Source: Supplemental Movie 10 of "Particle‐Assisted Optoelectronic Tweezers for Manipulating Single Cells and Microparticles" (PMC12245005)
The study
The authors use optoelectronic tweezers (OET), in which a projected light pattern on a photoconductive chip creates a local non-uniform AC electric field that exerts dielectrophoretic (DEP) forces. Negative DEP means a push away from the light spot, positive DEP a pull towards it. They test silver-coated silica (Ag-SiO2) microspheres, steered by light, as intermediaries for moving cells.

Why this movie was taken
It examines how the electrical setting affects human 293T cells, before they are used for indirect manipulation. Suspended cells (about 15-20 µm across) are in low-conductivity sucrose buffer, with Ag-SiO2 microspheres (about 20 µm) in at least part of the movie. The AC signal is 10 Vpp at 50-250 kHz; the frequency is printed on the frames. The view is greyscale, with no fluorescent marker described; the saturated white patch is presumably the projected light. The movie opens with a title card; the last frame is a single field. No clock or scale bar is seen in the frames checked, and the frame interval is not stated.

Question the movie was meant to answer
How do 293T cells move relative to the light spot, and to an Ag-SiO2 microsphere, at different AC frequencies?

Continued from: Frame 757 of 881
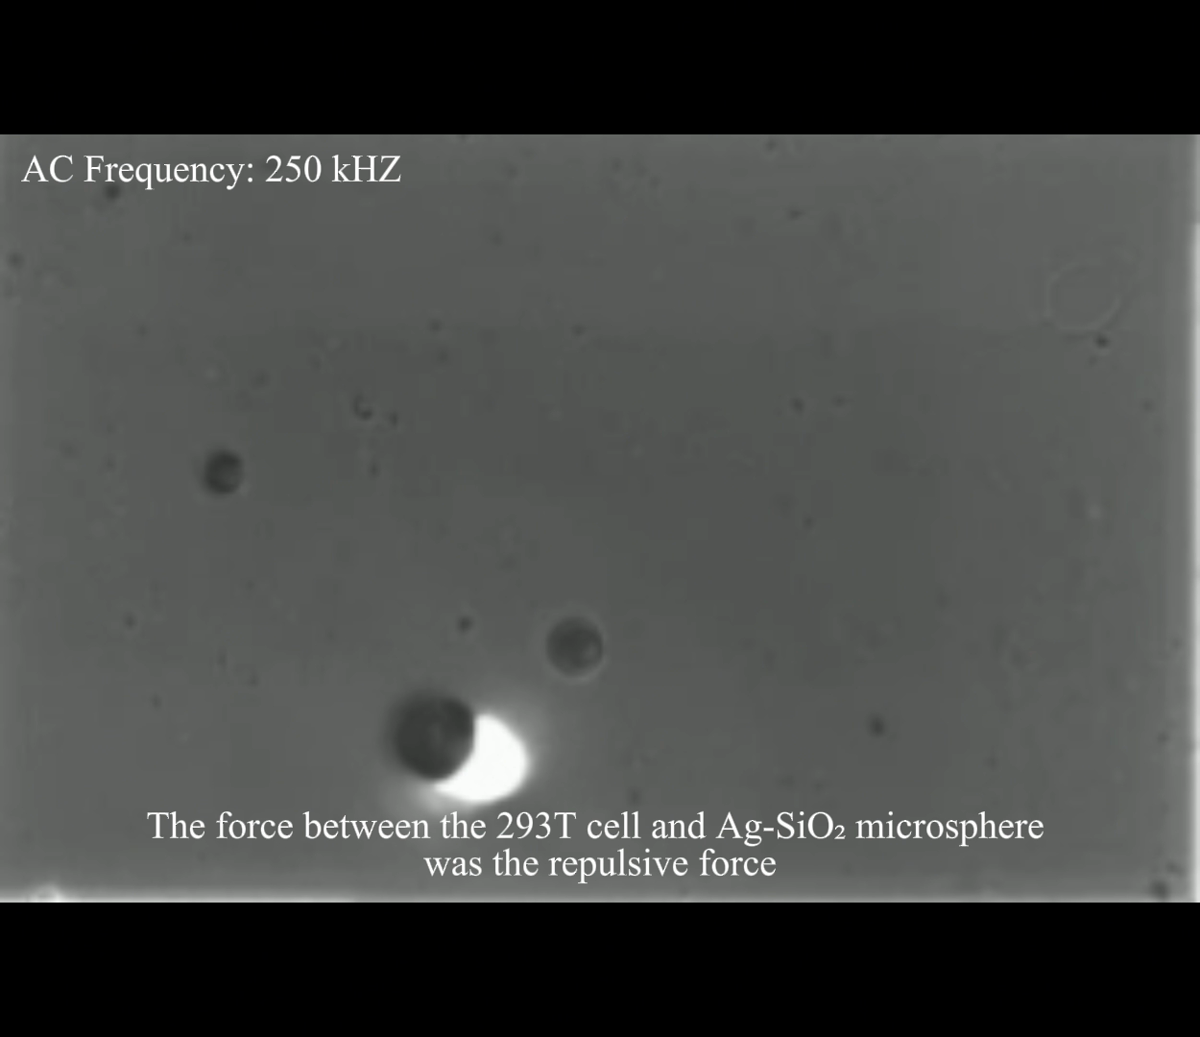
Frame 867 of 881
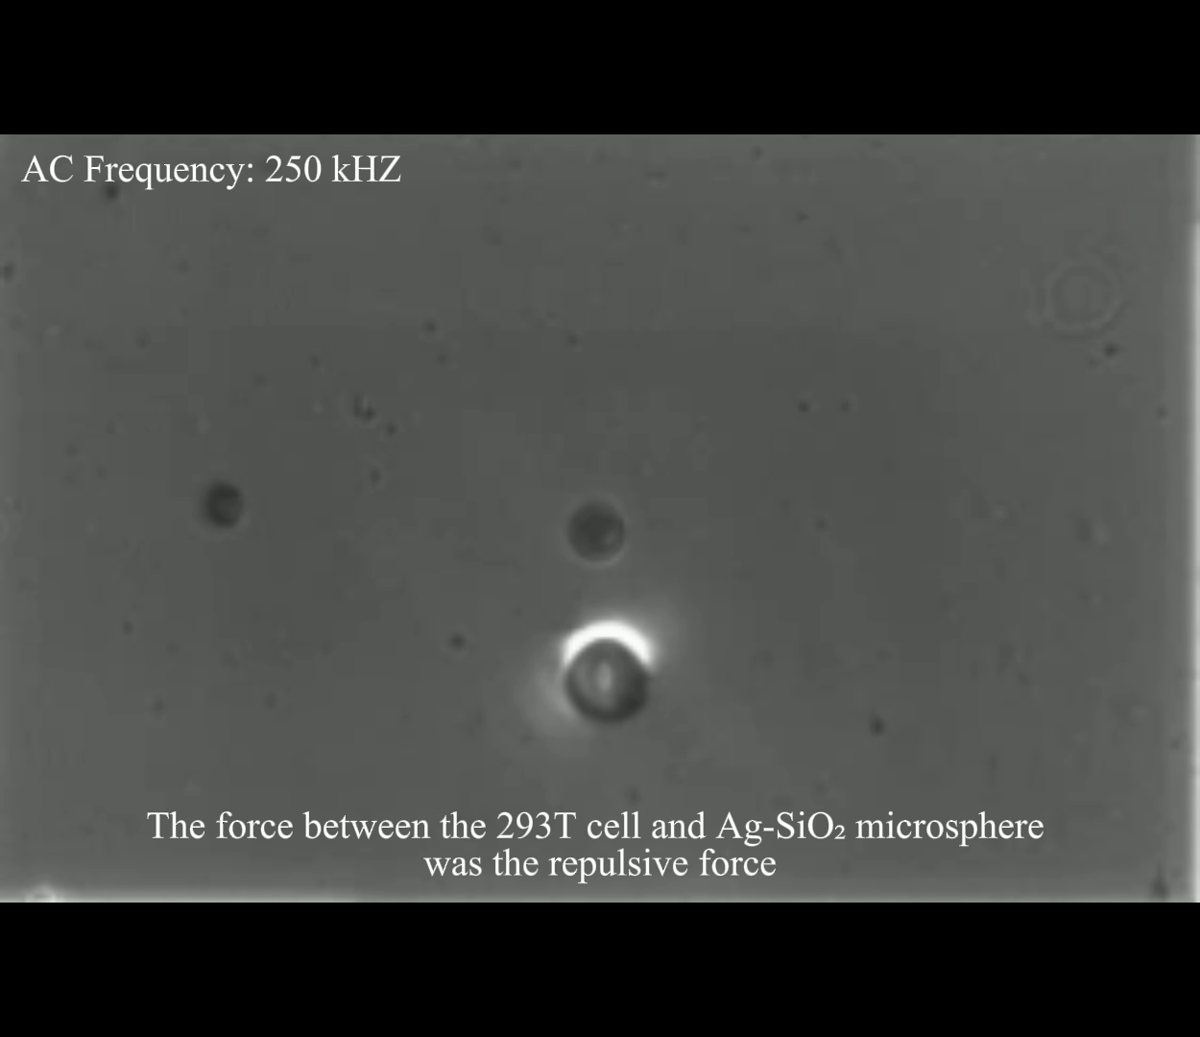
At 250 kHz the 293T cell is still pushed away by the Ag-SiO2 microsphere, and it keeps moving even when the microsphere nearly stops. The cell retreats about two diameters in all. It shifts sideways while the microsphere swings beneath its flank, then moves almost straight away once the two line up, and the gap stays near 1.5 to 1.9 diameters. During the pause the cell still drifts outward by nearly half a diameter, widening the gap until the microsphere advances again.

With negligible inertia, this needs a continuing force, as expected if capacitive current still polarises the cytoplasm parallel to the microsphere. It further weakens the displaced-liquid explanation, and over the interval the fine particle and small distant cell drift about a third and two-thirds of a diameter the opposite way, so the cell moves against the background drift. Steady local electro-osmotic flow remains possible. The light ends up directly facing the cell, about one diameter away, without drawing it in, so repulsion probably dominates. The cell remains round, without visible blebbing.

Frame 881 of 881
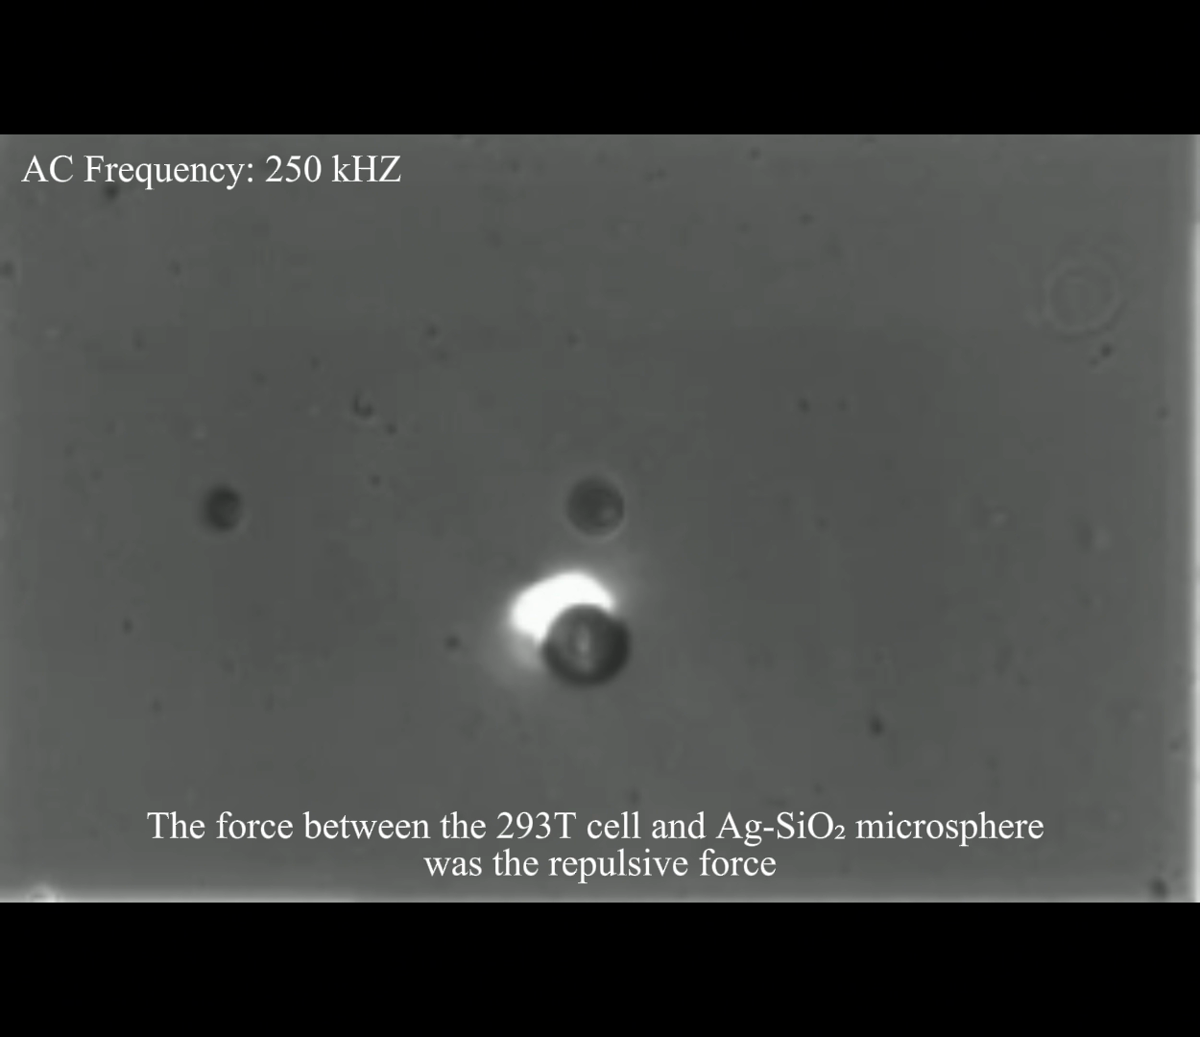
The 293T cell is still repelled by the Ag-SiO2 microsphere as the movie ends, retreating another 0.4 diameter or so almost straight along the line joining them. The microsphere advances faster, by about 0.7 cell diameter, narrowing the gap to about 1.3. The cell ignores its sideways component, as expected for parallel dipoles. The fine particle and small distant cell hardly move, so bulk flow is not responsible.

The light pulls ahead of the microsphere to about three-quarters of a diameter from the cell without capturing it. I gave such failures too much weight earlier: bare light at 250 kHz also barely moved this cell until it came closer than that. The outward motion is the stronger evidence.

Overall, this cell switches from light-repelled and microsphere-attracted at 50 kHz to the reverse at 250 kHz, probably because current increasingly bypasses its membrane capacitively. One other cell also moved into a bright edge strip at 250 kHz, but the crossover frequency and its cell-to-cell variation remain unmeasured. Its round, unblebbed outline shows no gross damage, but cannot establish viability.

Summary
A suspended 293T cell behaves as conductive cytoplasm inside a thin insulating membrane, so the force on it depends on whether current crosses that membrane. No clock is shown, so times are frame numbers. At 50 kHz the membrane probably screens the cytoplasm: the cell retreated from light (frames 115-215). The light-led Ag-SiO2 microsphere then met and towed it (by 329), but lost it during a longer run (by 407). After an unlabelled adjustment, 250 kHz appeared at 445. Current now probably crossed the membrane capacitively, and the cell entered the light (by 499), was towed (511-529), and was uncovered within the former spot when the light went off (533). A second cell, which had hardly approached a bright strip at the field's edge, set off towards it as the label changed, quickened and entered it (445-575). The microsphere then pushed the first cell away without contact to the end (599-881). The microsphere followed light at both frequencies, so opposite, then parallel, induced dipoles explain the two responses; in a plane across the field, unlike particles attract and like ones repel (PMC6190311). The cell stayed passive and round, without visible blebbing; its viability was not tested.

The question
The movie answers clearly for one cell at two frequencies, and partly for 293T cells generally. At 50 kHz the cell moves away from light (frames 115-215) and is attracted to the microsphere (by 329, with escape by 407). At 250 kHz it is drawn into light (469-533) and repelled by the microsphere (599-881). A second cell's move into the edge strip supports positive DEP at 250 kHz, if that strip is projected light. Continued retreat while the microsphere nearly stops (757-867), while a nearby particle and a distant cell drift the opposite way, argues against bulk flow or displaced liquid. Local electro-osmotic flow is not excluded. The crossover frequency, force sizes and cell-to-cell variation were not measured, and 50 kHz was not revisited.

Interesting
First, frequency and time are confounded. Field exposure, or ion leakage into sucrose buffer, could alter the cell's electrical properties. I think frequency is the main cause, with high confidence: the second cell changed course as the label changed, and the first kept its size and contrast after lying in the light, unlike the swollen, paler cell in the authors' lysis movie at 50 kHz. Background drift roughly doubled at the same moment, but the second cell came to move more than twice as fast as that drift. Reversibility is untested. Alternating 50 and 250 kHz on one cell, with propidium iodide and calcein, would help.

Second, bare light at 250 kHz hardly moved the first cell until it was less than half a diameter away, whereas repulsion at 50 kHz acted across about a diameter. This could mean 250 kHz lies only modestly above its crossover, or that chip performance falls with frequency. The second cell began moving towards its strip from most of a diameter away, so geometry or cell differences may matter instead. Confidence is low. Measuring speed against gap and frequency, with reference beads, would help.

Third, the cell left the microsphere cleanly after contact and towing, without visible tethers or blebs, suggesting little membrane adhesion to silver. Confidence is moderate, because fine tethers would be unresolved. A membrane dye, varied contact times and later culture would test adhesion and silver toxicity.

